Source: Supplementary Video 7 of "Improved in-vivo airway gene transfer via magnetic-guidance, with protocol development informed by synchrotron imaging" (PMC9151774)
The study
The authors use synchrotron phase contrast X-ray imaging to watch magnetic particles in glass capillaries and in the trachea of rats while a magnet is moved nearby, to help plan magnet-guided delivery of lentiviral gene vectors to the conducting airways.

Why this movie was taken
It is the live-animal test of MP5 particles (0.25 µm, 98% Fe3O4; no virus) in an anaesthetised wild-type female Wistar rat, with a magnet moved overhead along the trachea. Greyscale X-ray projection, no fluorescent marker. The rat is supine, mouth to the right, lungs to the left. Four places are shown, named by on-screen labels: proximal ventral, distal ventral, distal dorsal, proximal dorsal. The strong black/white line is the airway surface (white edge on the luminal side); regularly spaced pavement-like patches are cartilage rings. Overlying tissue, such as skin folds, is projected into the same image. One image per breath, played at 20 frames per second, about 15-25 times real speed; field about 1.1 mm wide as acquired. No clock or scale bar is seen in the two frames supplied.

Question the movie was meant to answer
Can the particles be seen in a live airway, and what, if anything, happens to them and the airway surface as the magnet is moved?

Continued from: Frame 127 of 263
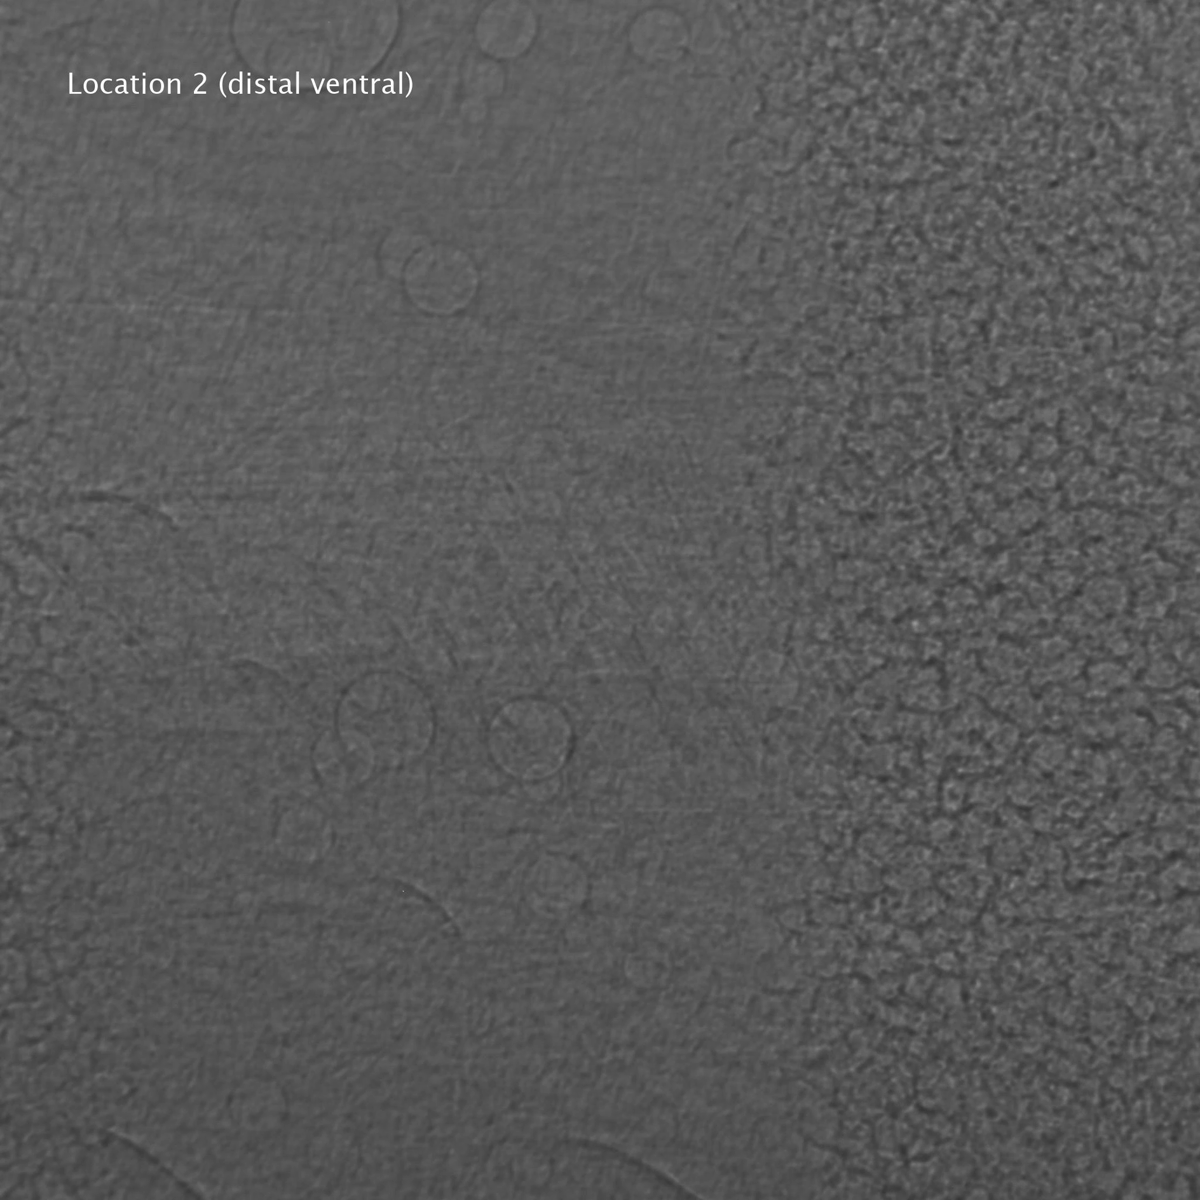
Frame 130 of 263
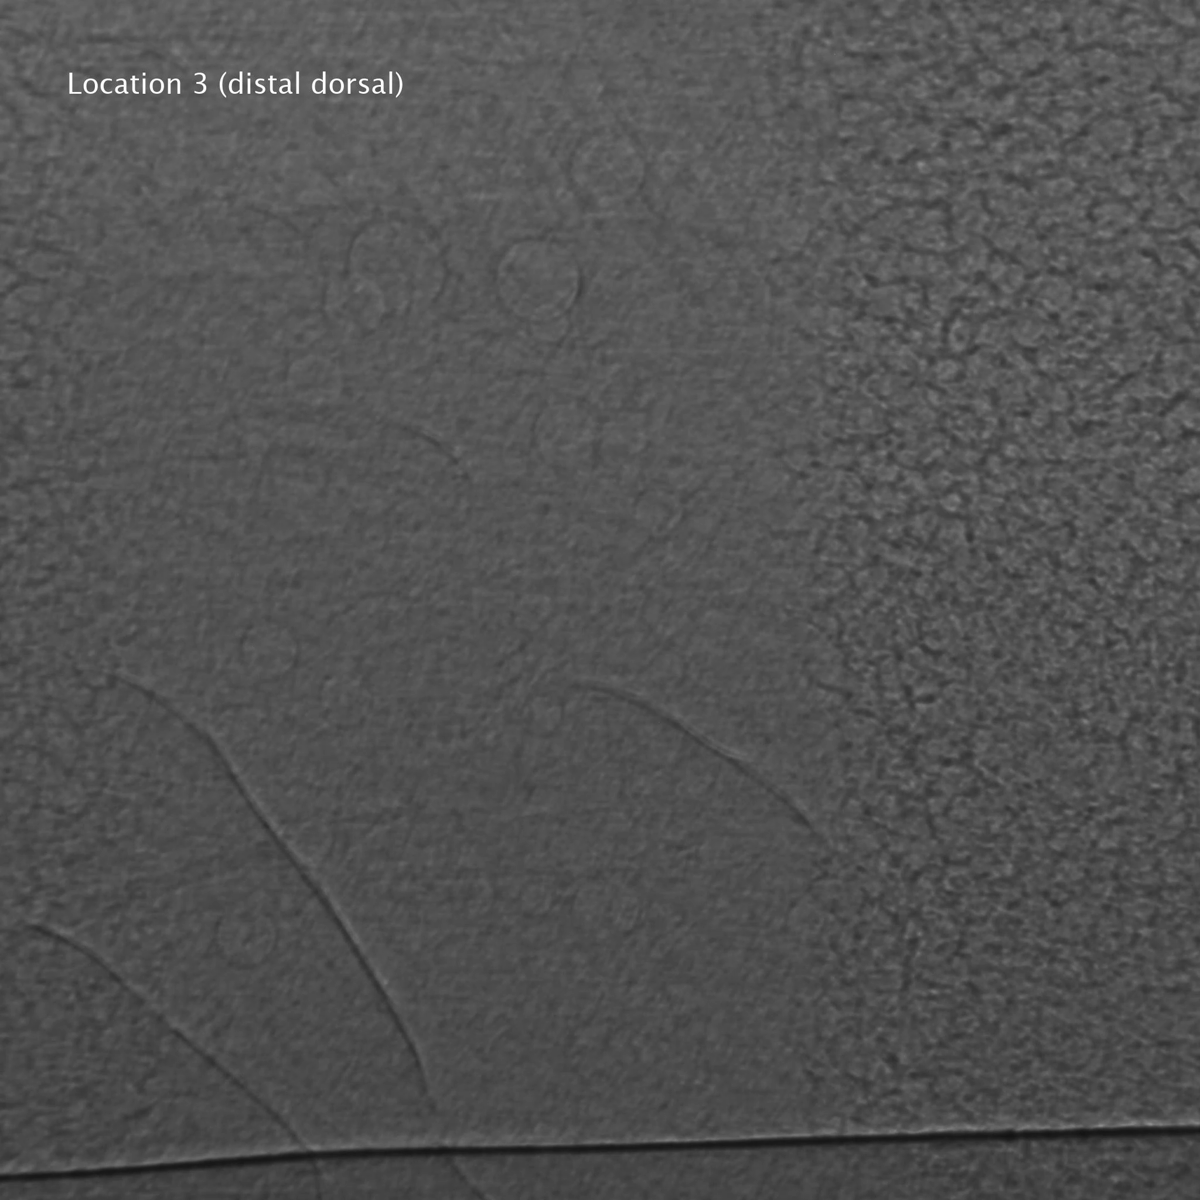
The dorsal wall of the distal trachea now comes into profile, and its lining looks smooth and taut, with no clump or projection. The tissue holds still for one breath, smears straight across the airway, then reappears about 0.4 mm further along with cartilage, round bodies and creases keeping their spacing. With the new label, that confirms repositioning, not a tissue response. The two shifts put about 1.6 mm between the ventral and dorsal surfaces, so the strings seen before lie near the middle of the airway and should be at the ventral edge of this view. Fine streaks there lean lungward by about 32°, matching their last lean, so they are probably the same population.

In a supine rat this wall is the lower one, so particles or liquid settling under gravity might be expected here, while an overhead magnet would pull away from it. The bare surface shows no such pool at the start, though a thin film or dispersed particles could be missed.

The cartilage pattern becomes finer and fainter dorsally. Tracheal rings are known to be C-shaped, with smooth muscle on the dorsal side facing the oesophagus (PMC9094403), so the ring may be thinning toward its end.

The curved edges I left open as wall contours or folds continue faintly past the airway surface, which favours overlying skin folds.

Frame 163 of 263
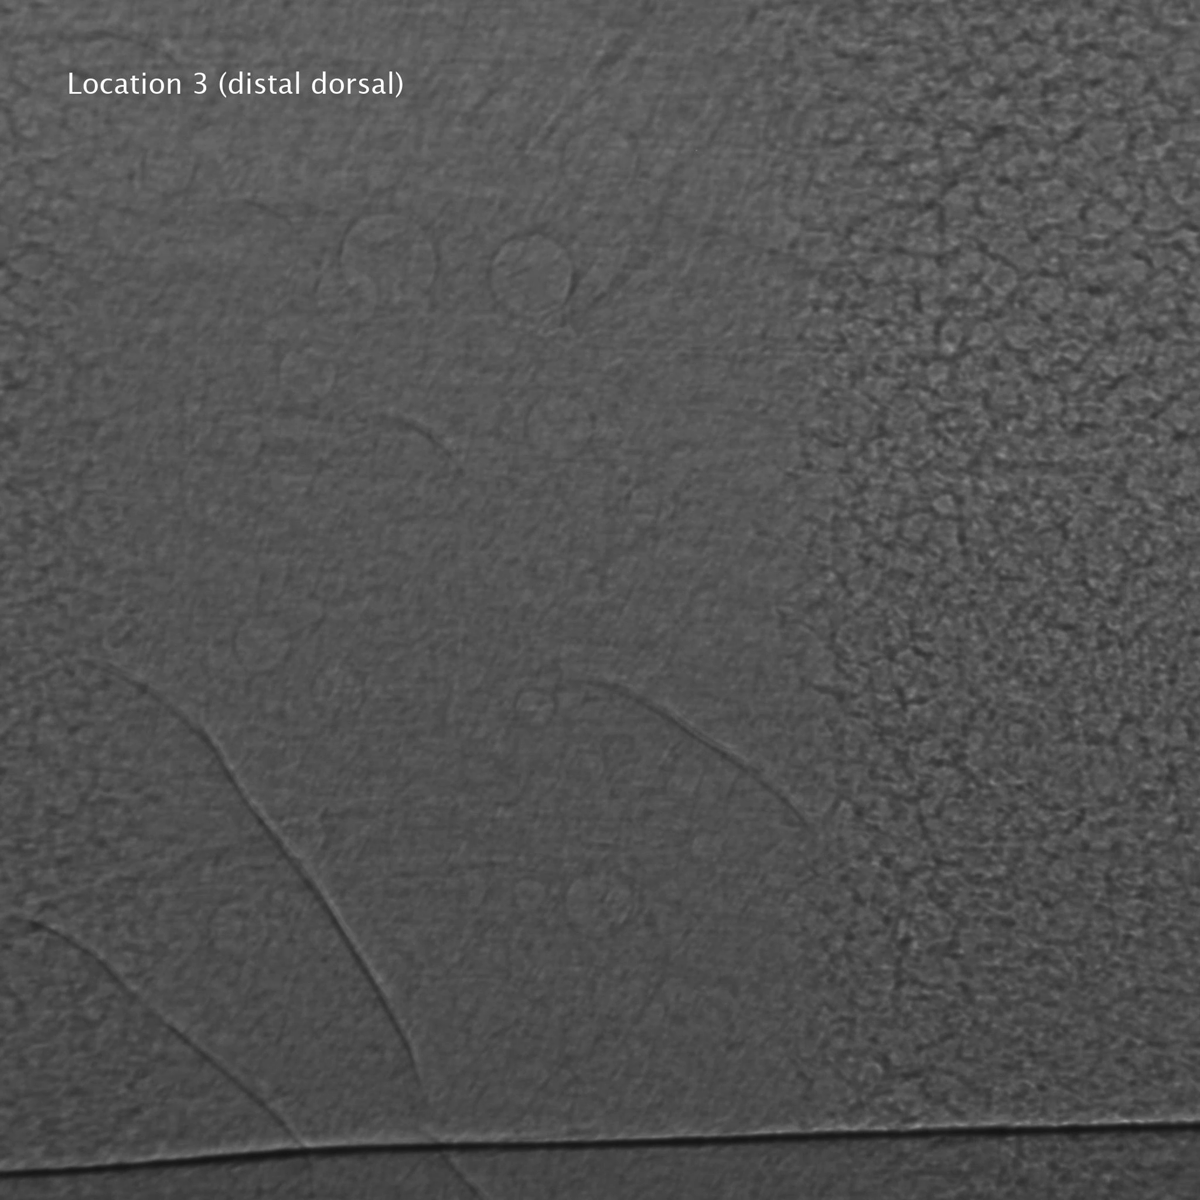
The particle strings near mid-airway swing over again, from lungward to mouthward, while the distal dorsal wall stays bare and stable. They lean lungward by about 32° until frame 143, stand upright near frame 148, and tilt mouthward by 30-40° from about frame 154. A dense dark clot rides among them at the same level as the one seen from the ventral side, and is probably the same object. It edges mouthward by about 25-30 µm while the cartilage drifts slightly the other way. That fits a second passage of the magnet, whose position is still not shown, and shows the strings survived the first.

The strings lie far from the dorsal surface, about 0.8-1 mm away. That lining keeps the same gentle slope, and no clump settles on it or rises from it, so a growing gravity-fed pool here is unlikely. The cartilage, round bodies and curved edges drift together by only about 5-10 µm, mostly lungward, which fits breathing or a slight posture change.

Ciliary transport in rat trachea runs at roughly 0.5-2 mm per minute for mobile cargo (PMC6662859), fast enough to cross much of this field in half a minute. The strings do not travel like that, so the magnet or adhesion probably holds them. The round bodies do not turn with the strings, so they belong to another depth or are trapped.

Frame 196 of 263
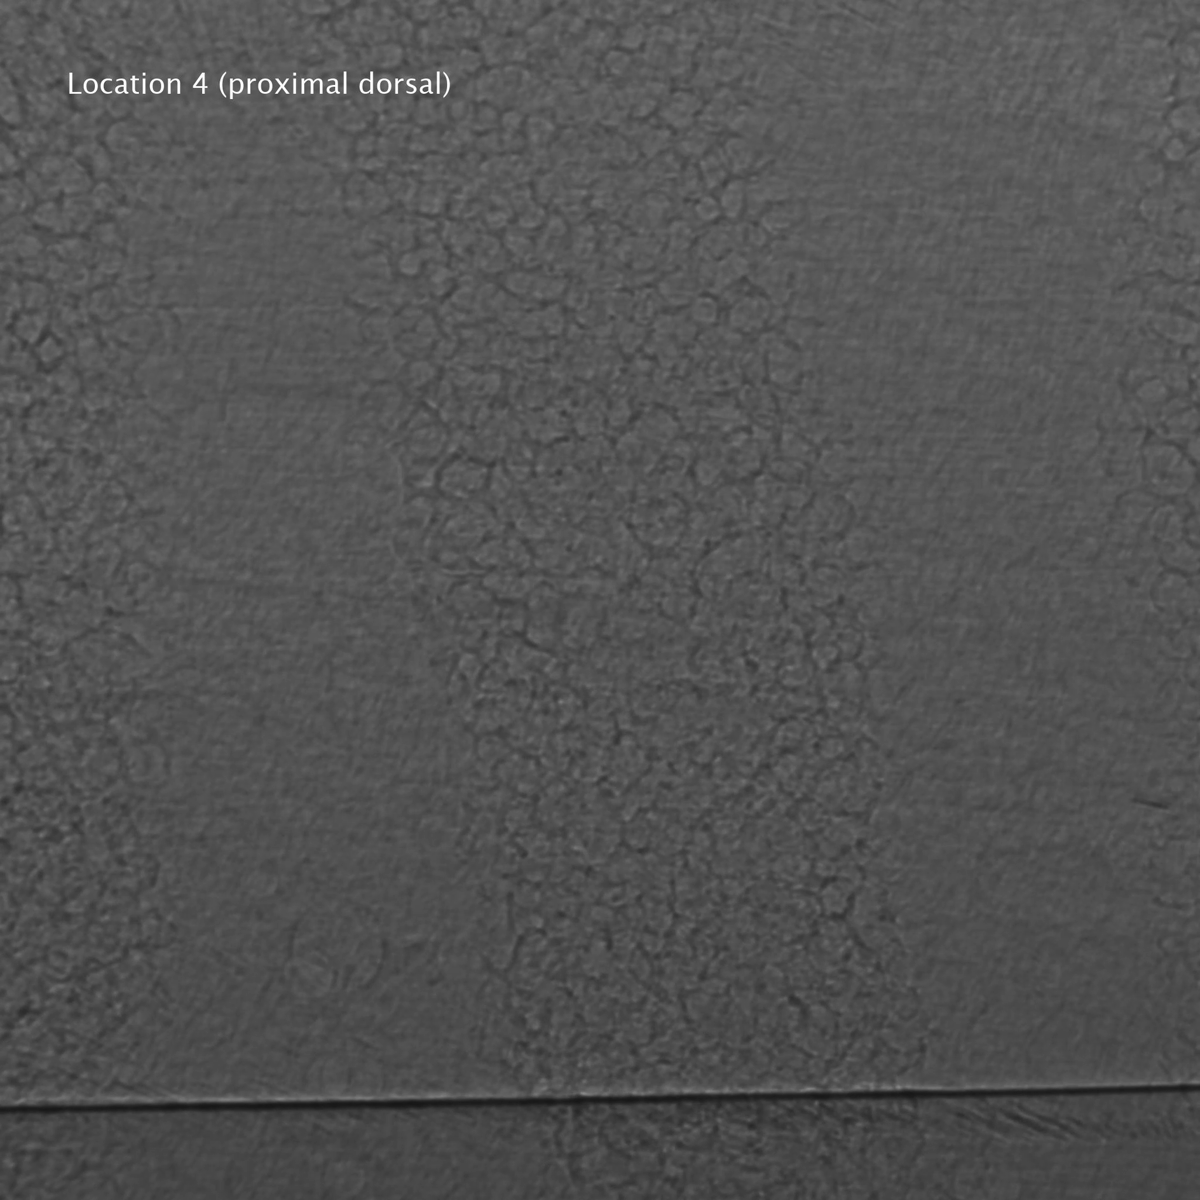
The mid-airway strings swing back to their lungward lean, and at the next site a second population lies almost flat against the dorsal surface. At the distal dorsal site the strings pass upright near frame 171 and rest at about 32-37° lungward by frame 178; the dorsal lining stays clean throughout. Cartilage and curved edges then move lungward together by more than half a millimetre, streaked along the airway, so this is repositioning toward the mouth, which the new label confirms.

The proximal dorsal lining now in view is straight and smooth and barely moves over about five breaths. Just beneath its mouthward half, fine dense streaks lean lungward, 60-65° from upright, in a layer about 40 µm deep. They resemble the strings that turned at the other sites, so they are probably MP5 lying in airway liquid or mucus below the air-liquid surface, although without movement tissue fibres remain possible. Particles on this lower wall would fit settling in a supine animal.

Three rings are in view, the middle one about 0.4 mm wide, separated by softer gaps that let the trachea bend while staying open. The chondrocyte pattern of the middle ring continues beyond the airway surface, so the cartilage projects deeper than the dorsal lining here; the arms of a C-shaped ring extending beside or behind the trachealis would fit.

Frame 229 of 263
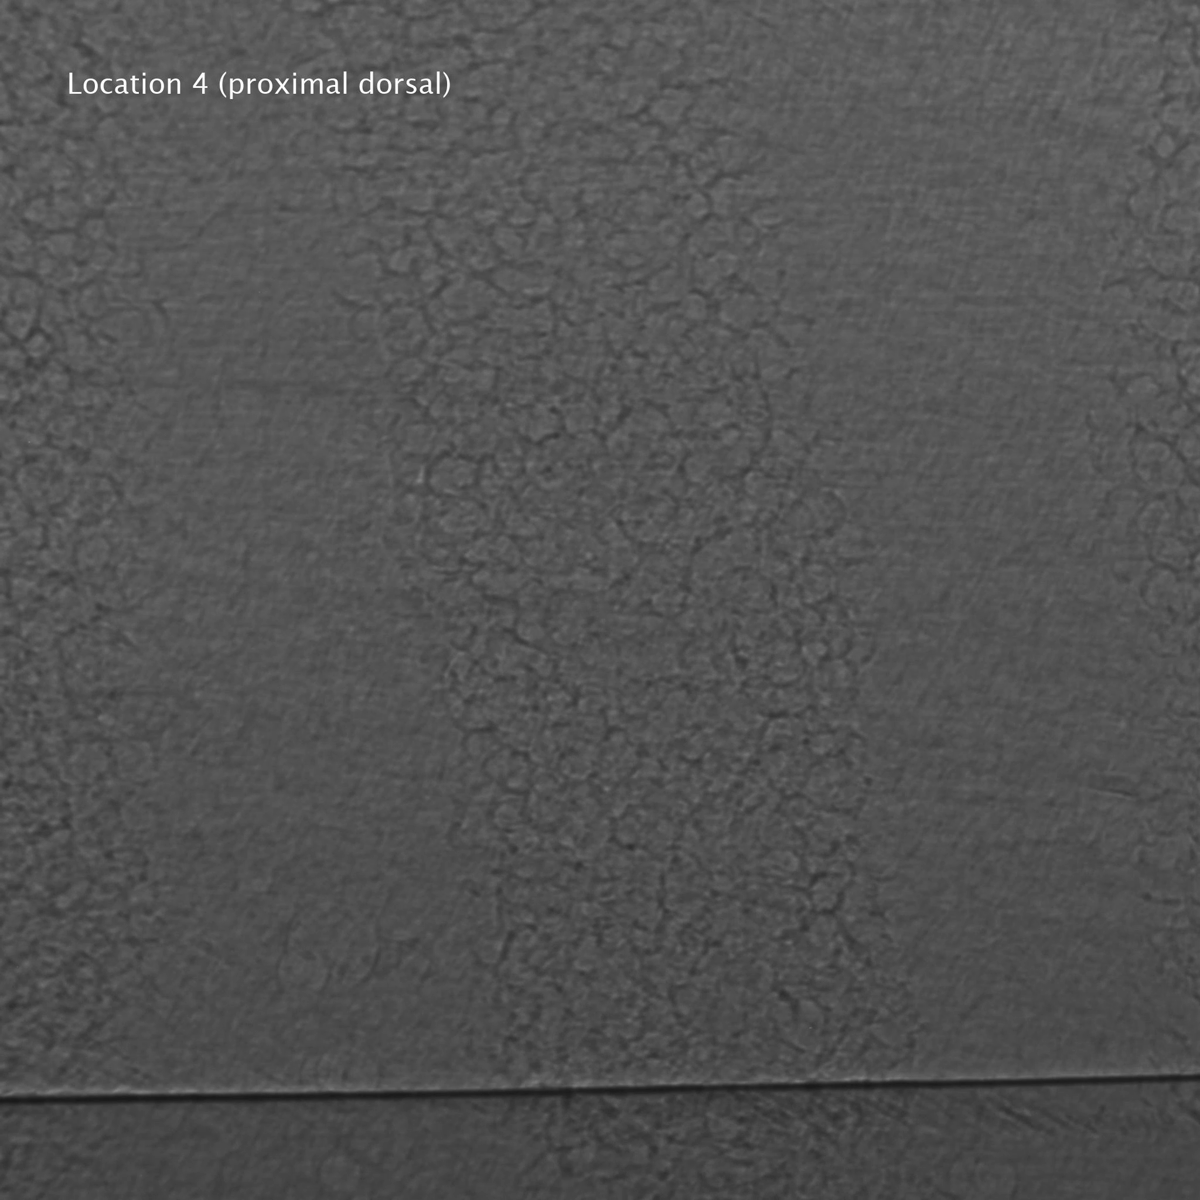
The particle strings beneath the proximal dorsal surface stand up and lie down again, and the airway surface above them rises and falls with them. They lean lungward by about 62-65° until frame 201, turn upright by frames 206-218 so that a fringe about 50-60 µm tall fills the layer under the surface, and sink back to about 62° lungward by frames 225-229. They never clearly pass to the mouthward side, as if the magnet came overhead and withdrew.

The mouthward half of the surface lifts by about 15-20 µm as the strings rise, stays up while they stand, and flattens as they tip over, ending about 7 µm further into the lumen. The lungward half, with no clear strings, lifts less. Cartilage and a round outline behind the layer shift only about 5-10 µm, so the layer thickens and the deeper tissue does not bow. The simplest reading is that upright strings, taller than the liquid is deep, push or pull its surface toward the lumen against surface tension. In the companion sequence from a rat that had been killed, the surface also sits further into the lumen beside upright strings, so living muscle is not needed. Trachealis tightening or oesophageal pressure is therefore less likely, though not excluded.

The lift is smooth and reversible, and no string breaks through the surface.

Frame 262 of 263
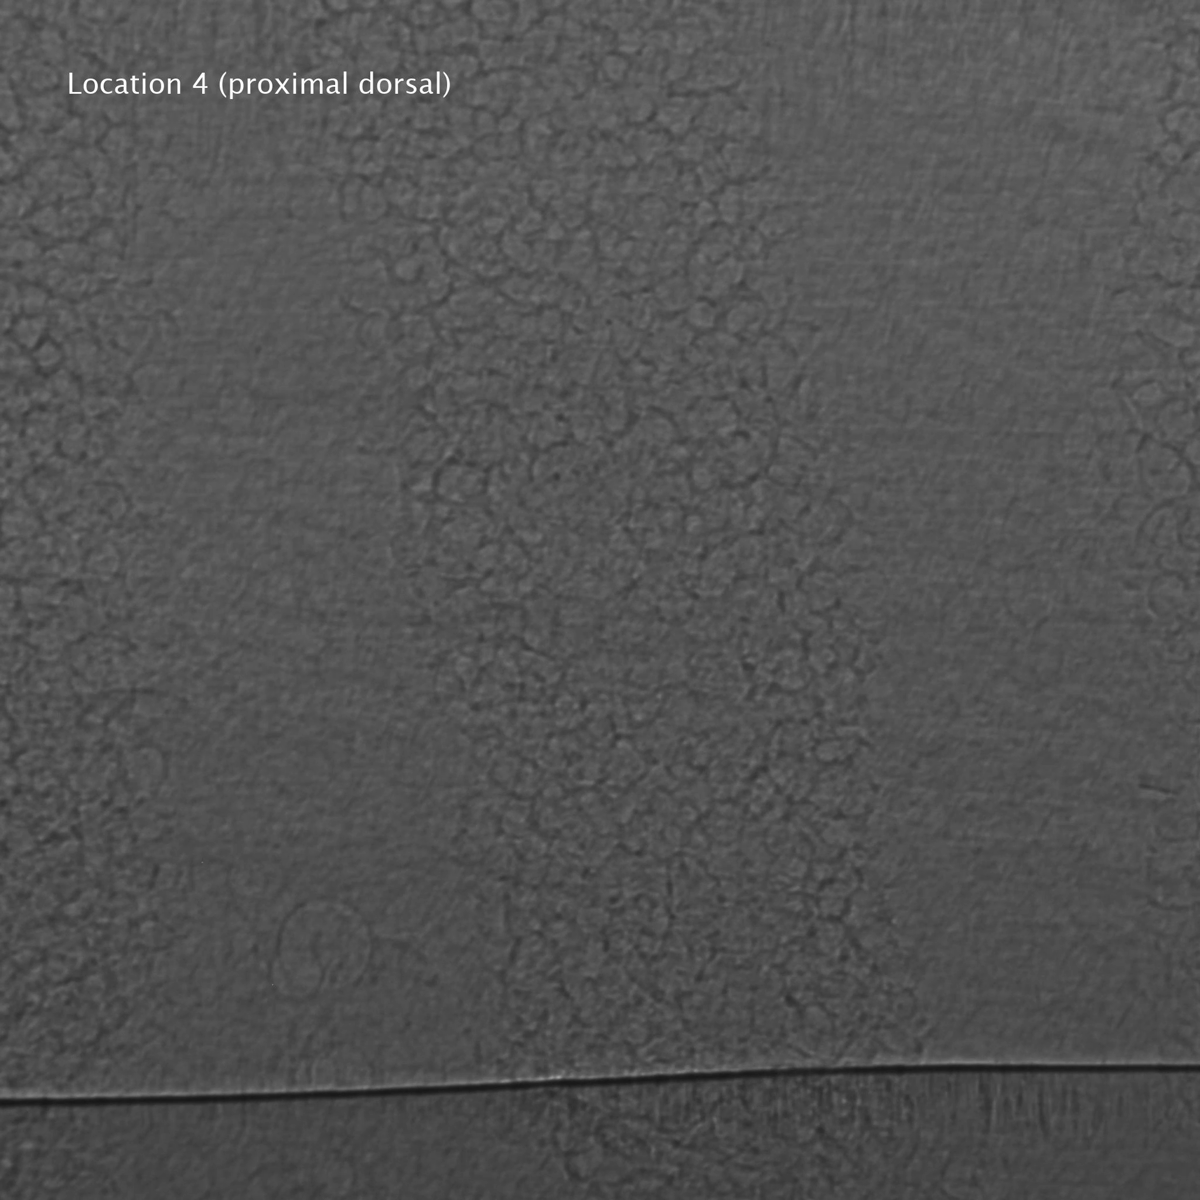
The strings stand up a second time, topple toward the mouth instead of the lungs, and stand again, with the surface rising at each upright phase. From about 62° lungward they reach upright by frames 235-240 and the mouthward half of the surface lifts again by about 15-20 µm within six breaths. They then tip mouthward, to about 57-60° by frames 247-253, and the surface flattens. They are nearly upright again in this frame, and the surface has risen once more by some 10-15 µm.

This is a stronger test of cause than the first rise: the surface drops whichever way the strings fall, and its height follows how upright they are. That fits strings lifting the liquid surface as the magnet passes overhead, and would be a coincidence for oesophageal activity or trachealis contraction. The cartilage moves only a few µm during each rise, so the rings brace the tube while the liquid layer changes shape.

The strings return to the same stretch of wall after leaning both ways, so they are re-aimed with little net transport, and the local surface or mucus probably anchors them. For gene delivery this suggests a magnet can keep particles at one place against clearance, while string formation may limit how evenly they coat the epithelium. No virus is present here, so uptake is not tested.

